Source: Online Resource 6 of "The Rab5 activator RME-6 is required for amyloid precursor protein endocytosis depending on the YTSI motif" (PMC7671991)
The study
The authors express myc-tagged human APP, either wild type or with changes in its intracellular C-terminus, in cultured cells and use antibody uptake assays to compare how the different sorting motifs bear on APP internalization.

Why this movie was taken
It is one of a set of live recordings, one per APP variant, made under the same conditions. The printed label reads "APP delta NPTY": APP lacking the NPTY motif (amino acids 680–691 deleted). Mouse neuroblastoma N2a cells were transfected 15–20 h earlier, cooled to stop endocytosis, and incubated for 30 min at 4 °C with an Alexa 488-conjugated anti-myc antibody, which labels the N-terminal tag of APP at the cell surface (green). Unbound antibody was washed off, 37 °C medium was added and imaging began immediately. Single focal plane (no z-stack), widefield fluorescence with autofocus, 1 frame per min over 20 min; 20 frames. Scale bar 10 µm.

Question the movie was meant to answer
Where is the antibody-labelled APP ΔNPTY signal in each cell, and does its distribution change during the recording at 37 °C?

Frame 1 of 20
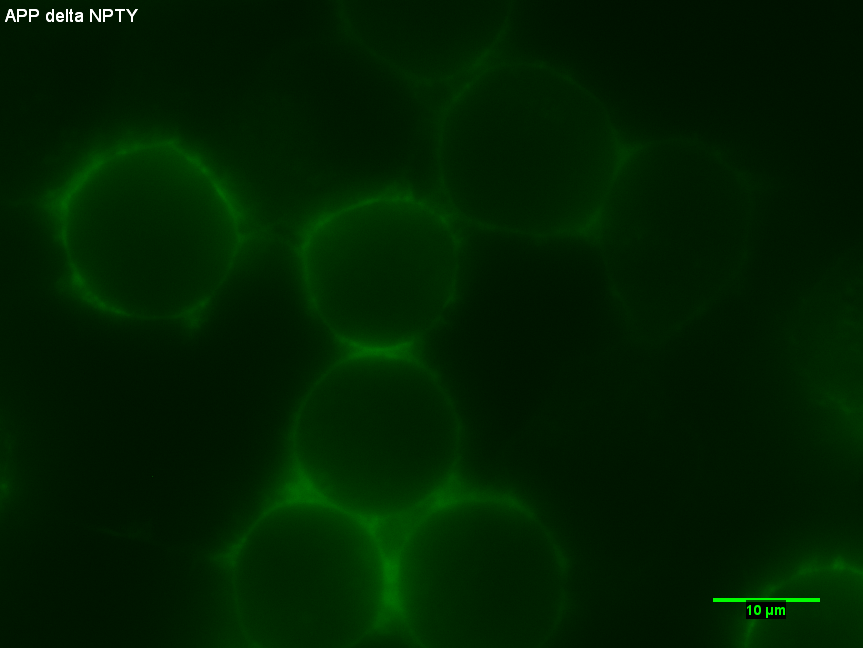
These N2a neuroblastoma cells carry APP ΔNPTY in their plasma membrane, and the antibody-tagged molecules are still at the surface as the cells warm. APP spans the membrane once, with its myc-tagged N-terminus outside and a short tail in the cytosol. In other work, the NPTY motif in that tail recruits PTB-domain adaptors and supports clathrin-mediated uptake into endosomes, where BACE1 can cleave APP. Cold halted membrane traffic during labelling, so the antibody marks a single cohort that was at the surface. Warming to 37 °C now tests whether this cohort can enter without NPTY; internalized APP would be expected to appear as puncta inside the rim.

At this first time point, the label outlines each rounded cell, and the well-labelled cells hold no distinct puncta. The two dim cells on the far side of the cluster already show a few faint grains inside; present before warming could have had much effect, they are probably autofluorescence or labelled membrane out of focus, and only a rise above them would count as uptake. Short, spiky labelled projections on several cells suggest that APP also occupies fine surface protrusions. Signal is stronger where cells abut, most simply because two labelled membranes, partly seen at a slant in widefield, add together; enrichment of APP at contacts is possible but not shown. Rim brightness differs widely between neighbours, as expected if transient transfection gave each cell a different amount of surface APP.

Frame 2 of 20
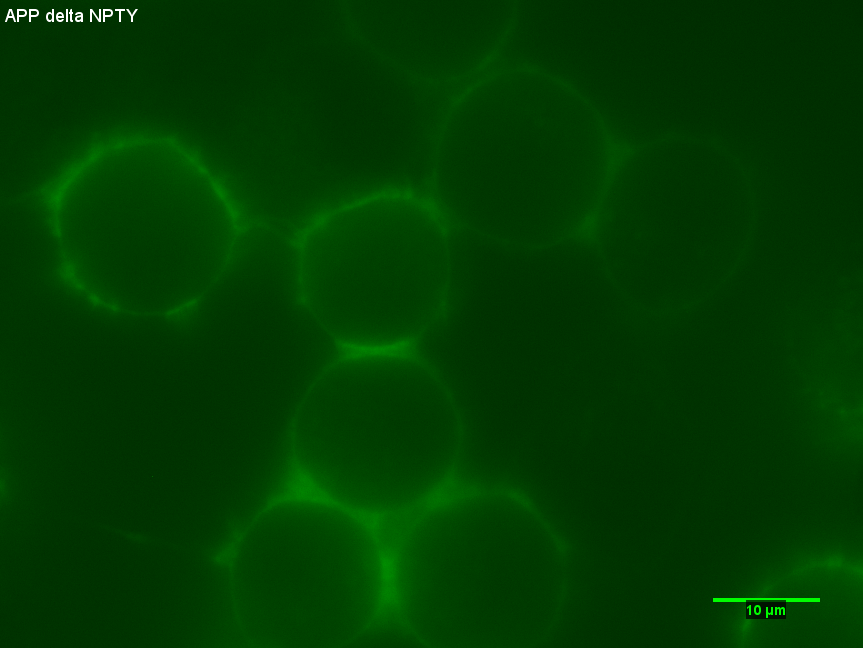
After about one minute of warming, the APP ΔNPTY cohort is still at the cell surface: label follows the rims and contacts, and no distinct puncta have appeared inside any cell. The interiors look brighter, but the cell-free areas brightened just as much, so this is a rise in background and not APP entering the cytoplasm. One minute is also early. Even efficiently internalized cargo needs time to form coated vesicles and gather in endosomes large enough to see in widefield, so this does not yet show that losing NPTY blocks uptake.

The bright, isolated cell's rim looks somewhat more beaded along its lower side. These patches lie on the outline, so they are probably folds or short protrusions carrying surface APP, though clustering within the membrane cannot be excluded. A thin labelled process between this cell and its neighbour is now sharper, which fits a fine membrane extension coming into focus or shifting slightly as the cells warm.

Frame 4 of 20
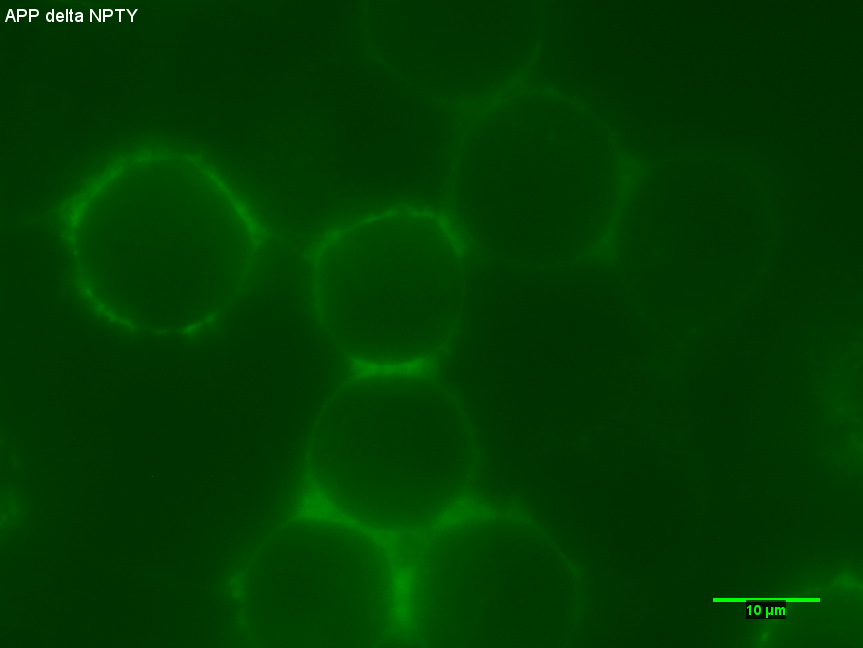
About three minutes into warming, the labelled APP ΔNPTY cohort is still overwhelmingly at the plasma membrane. Rims and contacts keep their label, and the cytoplasm has gained no clear population of puncta. The barely visible specks within the dim cells on the far side of the cluster were already there at the first time point and are no more prominent now, so they give no evidence of uptake; autofluorescence or labelled membrane above or below the focal plane would explain them. In other cells, clathrin-coated vesicles form within a minute or so, so the lack of new endosomes begins to fit slow entry without NPTY, but wild-type APP is needed for comparison.

The wedges of label where three cells meet and the band between the stacked pair remain bright, so surface APP is not visibly cleared from contacts. On the upper cell of that pair, a short patch of label is forming at the shoulder facing its dim neighbour while the flank below it dims; surface APP may be gathering there, or the membrane may be tilting. The cells shift together, which is stage drift, not migration. The thin process beside the isolated cell has faded again, favouring a focus change over the extension suggested earlier.

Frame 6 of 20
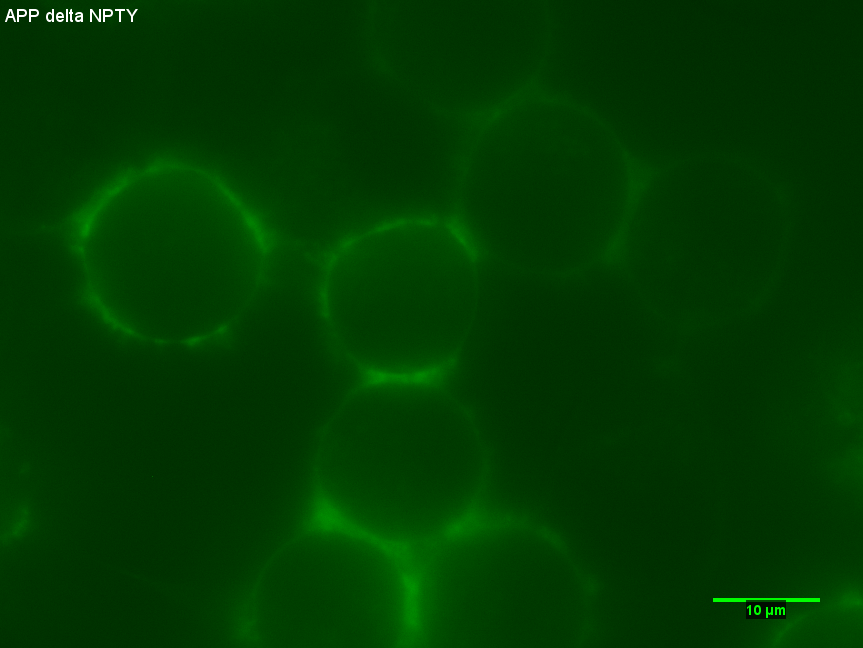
About five minutes into warming, the labelled APP ΔNPTY cohort remains in the plasma membrane. Rims and cell contacts keep their label, and no cell has built up new internal puncta. The faint specks inside the dim cells persist, and the clearest one, in the outermost cell, can be followed from the first minutes at much the same brightness; a structure that neither multiplies nor brightens is unlikely to be an endosome filling with APP. In other cells, efficiently internalized receptors usually reach early endosomes within about five minutes, so the lack of new puncta now fits slow uptake better than it did earlier. Small or dim vesicles could still escape widefield detection.

On the upper cell of the stacked pair, the shoulder patch facing the dim neighbour has become compact and bright, and label along the opposite free flank has become clearer, while the cap between them has become smoother. The membrane is probably tilting or shifting through the focal plane, although lateral movement of APP within it is possible. Label also persists in the band joining this pair, with no visible net loss from the contact.

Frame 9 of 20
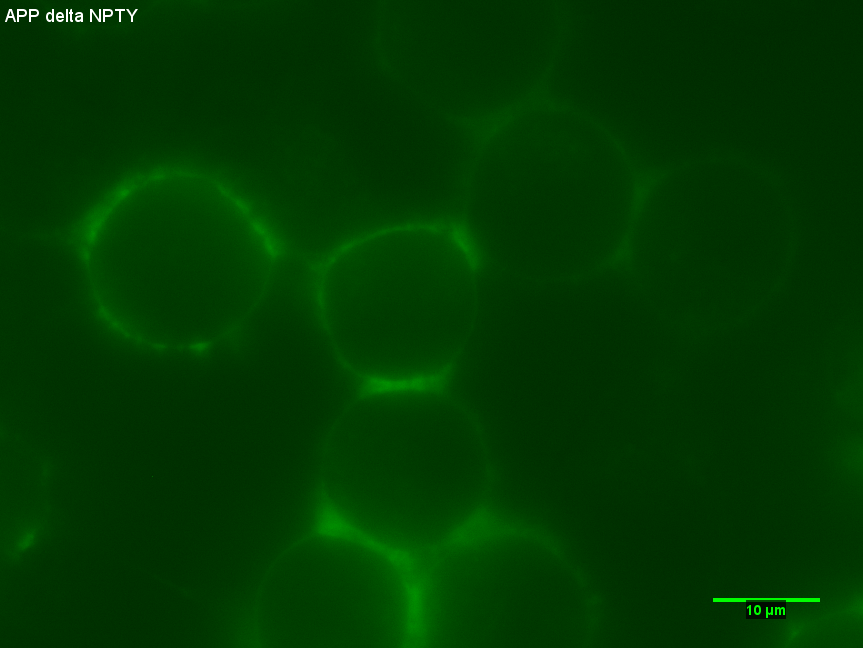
About eight minutes into warming, the APP ΔNPTY cohort still sits mainly in the plasma membrane: rims and contacts stay labelled, and no cell shows convincing internal puncta. Loss from the surface without visible puncta could also mean shedding or antibody release, but the persistent band between the stacked pair and the wedges below it give no sign of large-scale clearance. The longer this lasts, the better it fits slow uptake without NPTY, although this movie alone cannot show how wild-type APP would behave.

On the isolated cell, the short labelled patches along the lower rim give way to one more compact spot, while the small projection beside it fades and parts of the rim look dimmer and more beaded. The spot stays on the outline, so it is probably a membrane fold or surface cluster; an endosome just under the membrane cannot be resolved from these. Slight focus change or bleaching could explain the dimming without any APP having entered.

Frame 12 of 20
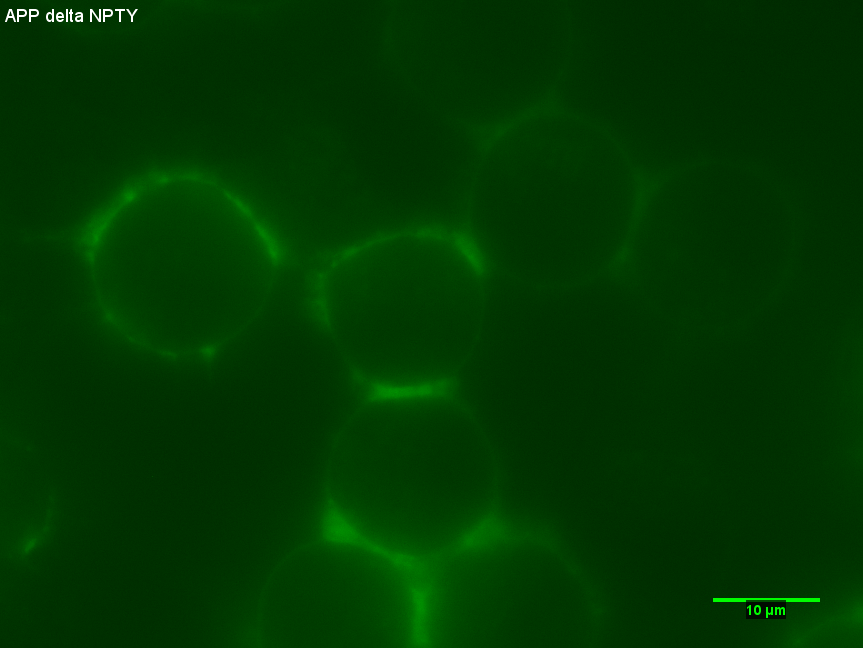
About eleven minutes into warming, the APP ΔNPTY cohort remains at the cell surface, and the main changes lie on or outside the rims. On the upper cell of the stacked pair, the left flank has gone step by step from a fairly smooth edge to a frayed one, with short labelled tufts pointing outward. The membrane is probably ruffling or extending small protrusions as actin dynamics recover at 37 °C, carrying surface APP with it, though a slow focus shift could also expose folds already there.

The compact spot on the isolated cell persists and now shows a faint outward stalk, which favours a protrusion over the endosome I left open earlier.

The contact band between the stacked cells keeps both its label and its width of about 1.2 µm. A very faint speck can now be made out inside the upper cell, a few micrometres from its frayed flank; it could be a first endosome or a fold of membrane out of focus. No cell has filled with puncta. In other work, more than half of surface APP is re-internalized within 10 min (PMC12489035), so slow entry is better supported, still without a wild-type comparison here.

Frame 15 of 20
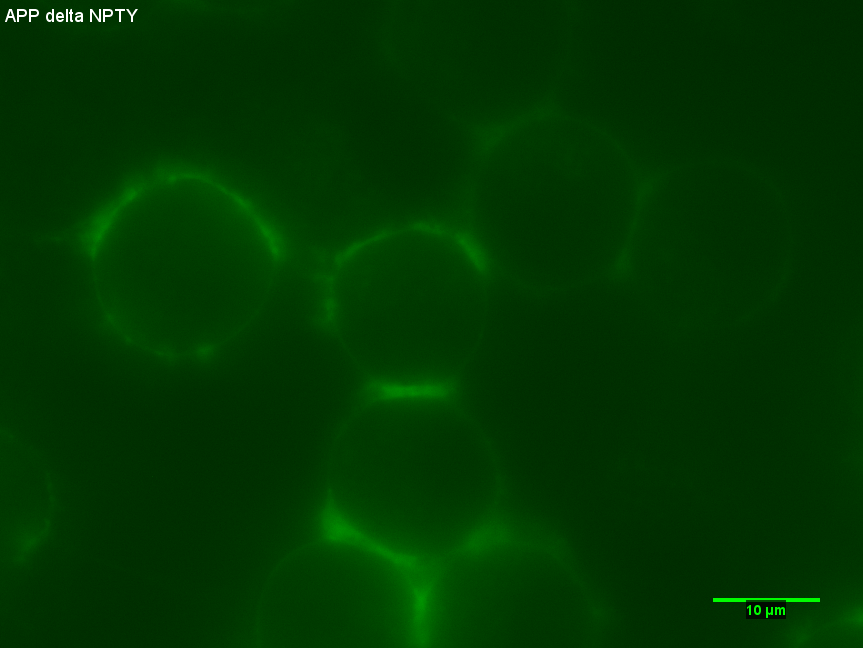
About fourteen minutes into warming, the APP ΔNPTY cohort is still held mainly in the plasma membrane, and the cells are reshaping that membrane with at most a trace of uptake. On the upper cell of the stacked pair, the left flank now carries patchy label standing slightly outside the rounded contour, with faint tufts at the shoulder reaching toward the isolated cell. This tufting grew clearer over the three minutes, so actin-driven ruffles or short protrusions remain the likelier reading, though actin is not labelled and a focus shift may contribute.

The band joining the stacked pair has become straighter but keeps its label, so APP is not being noticeably cleared from this contact. The very faint speck inside the upper cell persists, and a second has appeared nearer the cell's centre. They may be a few endosomes carrying APP, or labelled membrane lying above or below the focal plane; either way they hold very little of the cohort. The other cells gain no comparable puncta, which extends the case for slow rather than absent uptake.

The isolated cell's compact spot stays on its rim but has blurred and lost a clear stalk, so my protrusion reading there is less secure.

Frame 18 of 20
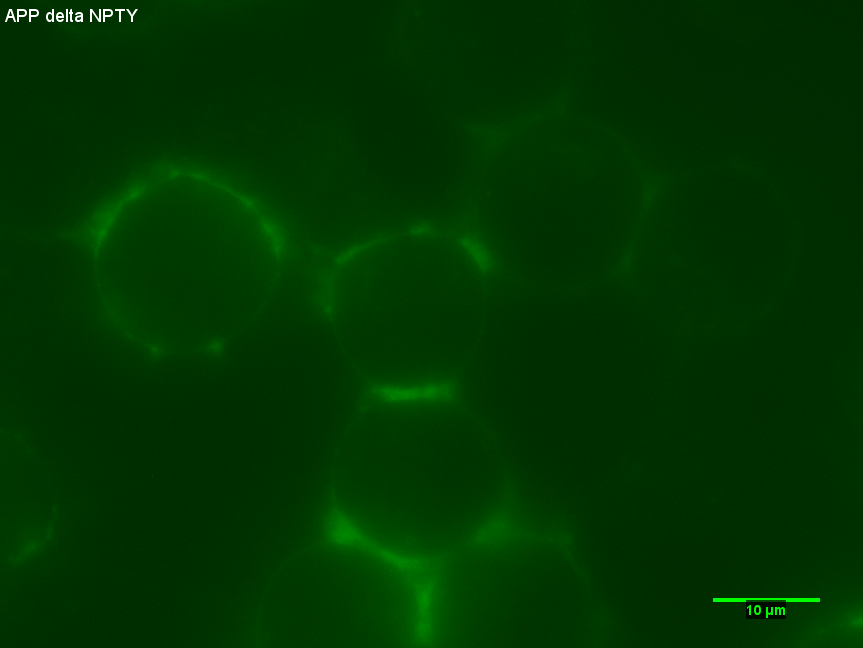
About seventeen minutes into warming, the APP ΔNPTY cohort is still at the plasma membrane but has become more unevenly distributed along it. On the isolated cell, the lower rim now carries two compact spots, which have moved apart along the rim from about 4 to 6 µm over three minutes while the label between them thinned. The spots sit on or just outside the outline and neither moves inward, so they are more likely surface clusters or the bases of protrusions than endosomes. On the upper cell of the stacked pair, the cap has separated from the shoulder patch, and the tufted left flank has faded except for a small spot at its lower end.

Gradual gathering of APP into folds could produce this patchiness, as could clustering by the bivalent anti-myc antibody, which crosslinks surface proteins in other systems. Focus change or bleaching could add to the gaps. The contact band and three-cell wedges keep their label. Only the few very faint specks in the upper stacked cell persist inside, without gathering into a bright cluster, so surface retention with at most a trace of entry fits best.

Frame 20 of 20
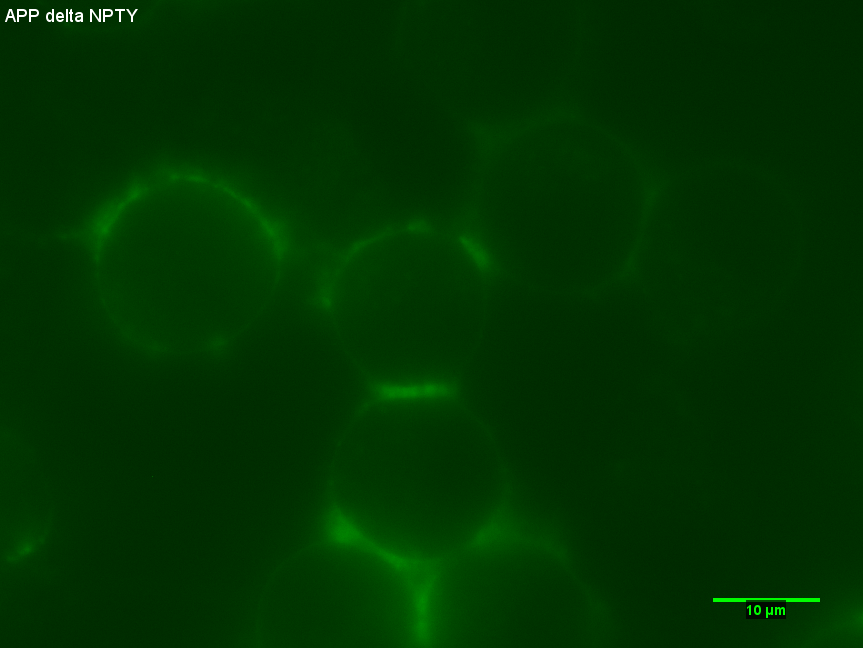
After about nineteen minutes at 37 °C, the APP ΔNPTY cohort is still mainly at the plasma membrane. Rims, three-cell wedges and the band joining the stacked pair keep their label, and only the upper stacked cell holds a few very faint specks that emerged during warming. In the companion wild-type recording, puncta have gathered into a bright cluster deep in the cell by this time while the rims have dimmed strongly, so this imaging can reveal efficient uptake and ΔNPTY falls far short of it. Without NPTY, APP probably recruits its endocytic adaptors poorly and enters slowly.

The isolated cell's two lower spots blur and fade mostly in the last minute, without moving inward. Over the same minute, the upper stacked cell's cap dims and smooths into a rounder contour, while the small spot on its left flank remains. Such joint changes on separate cells favour a focus shift over endocytosis. This late blur does not tell against the clustering within the surface that preceded it. Protrusions may also be relaxing, but one focal plane cannot separate these.

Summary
APP spans the plasma membrane with its myc tag outside and a short sorting tail inside. In other work, the tail's NPTY motif binds adaptors that support clathrin-mediated uptake, and more than half of surface APP is re-internalized within 10 min (PMC12489035). Cold labelling marked one surface cohort of APP ΔNPTY, and warming allowed membrane traffic to resume. At 0 min the antibody outlined rounded N2a cells, their contacts and fine protrusions; two dim cells already held faint internal grains, which persisted without brightening and so are not evidence of uptake. Through 3 and 8 min the rims and contacts stayed labelled and the interiors gained no convincing puncta. The cohort became patchier within the surface: from about 3 to 5 min a shoulder patch formed on the upper stacked cell as the flank below it thinned, and after 8 min the isolated cell kept label mainly on its upper rim. The stacked pair's contact straightened but kept its label. From about 11 min a few very faint specks emerged inside the upper stacked cell, possibly a trace of uptake. Membrane remodelling, lateral APP movement, focus change and bleaching could all contribute to the surface changes. The cohort stayed largely at the surface, probably because the altered tail recruits endocytic adaptors poorly.

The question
The APP ΔNPTY signal lies at the plasma membrane, along rims, contacts and short protrusions, from frame 1 to frame 20. Its distribution changes along the surface, becoming patchier, but there is no large transfer into the cell: the rims of the three best-labelled whole cells lose only about a tenth to a quarter of their signal, part of which may be bleaching. In the companion wild-type recording, loose puncta appear by about frames 4–6 and form a deep internal cluster by frames 9–12, while the rims of two cells fall by about a third and a half. Wild-type puncta there stand out about five times more than the brightest internal speck here, and the recording lacking both YTSI and NPTY looks much like this one. The movie therefore answers clearly where most label lies, and only partly whether a little enters: one widefield plane could miss small vesicles, and the upper stacked cell's specks may be endosomes or membrane out of focus. A few cells per recording give no reliable uptake rate, and the effect cannot be assigned to NPTY alone, because twelve residues are missing.

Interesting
1. The stacked pair's contact changes from a lens with flared ends (frame 1) to a straight band, mostly by frames 4–6. Its centre stays about 1.2 µm wide and keeps its label while the upper cell's free flank loses over half of its own. APP may be held there by trans-binding, supported by cell-clustering experiments (PMC4253958), or the contact may simply flatten into focus. Confidence is low to moderate. Confocal stacks with a membrane dye, FRAP, and mixed expressing/non-expressing pairs would test this.

2. A short patch develops where the upper stacked cell meets its dim neighbour, distinct by frames 4–6 and brightest around frames 9–12, while nearby rim thins. It could be local APP clustering at a contact, perhaps aided by bivalent antibody. Confidence is low. Monovalent anti-myc Fab and a membrane marker would separate clustering from folding.

3. The isolated cell retains label on its upper rim (about a tenth lower from frame 6 to 20) while the lower rim loses nearly half, and two spots on that lower rim move apart from about 4 to 6 µm (frames 15–18). A thin process persists on its outer side. Surface APP could be polarizing toward protrusions, though tilt may explain it. Confidence is low. Z-stacks with an actin reporter, and actin inhibition, would test it.

4. A few very faint specks emerge inside the upper stacked cell from about frames 11–13 and persist to frame 20. They could be slow, NPTY-independent entry; antibody crosslinking can itself drive APP into lysosomes in other cells (PMC4501290). Confidence is low. An acid wash and an early-endosome marker would test it.

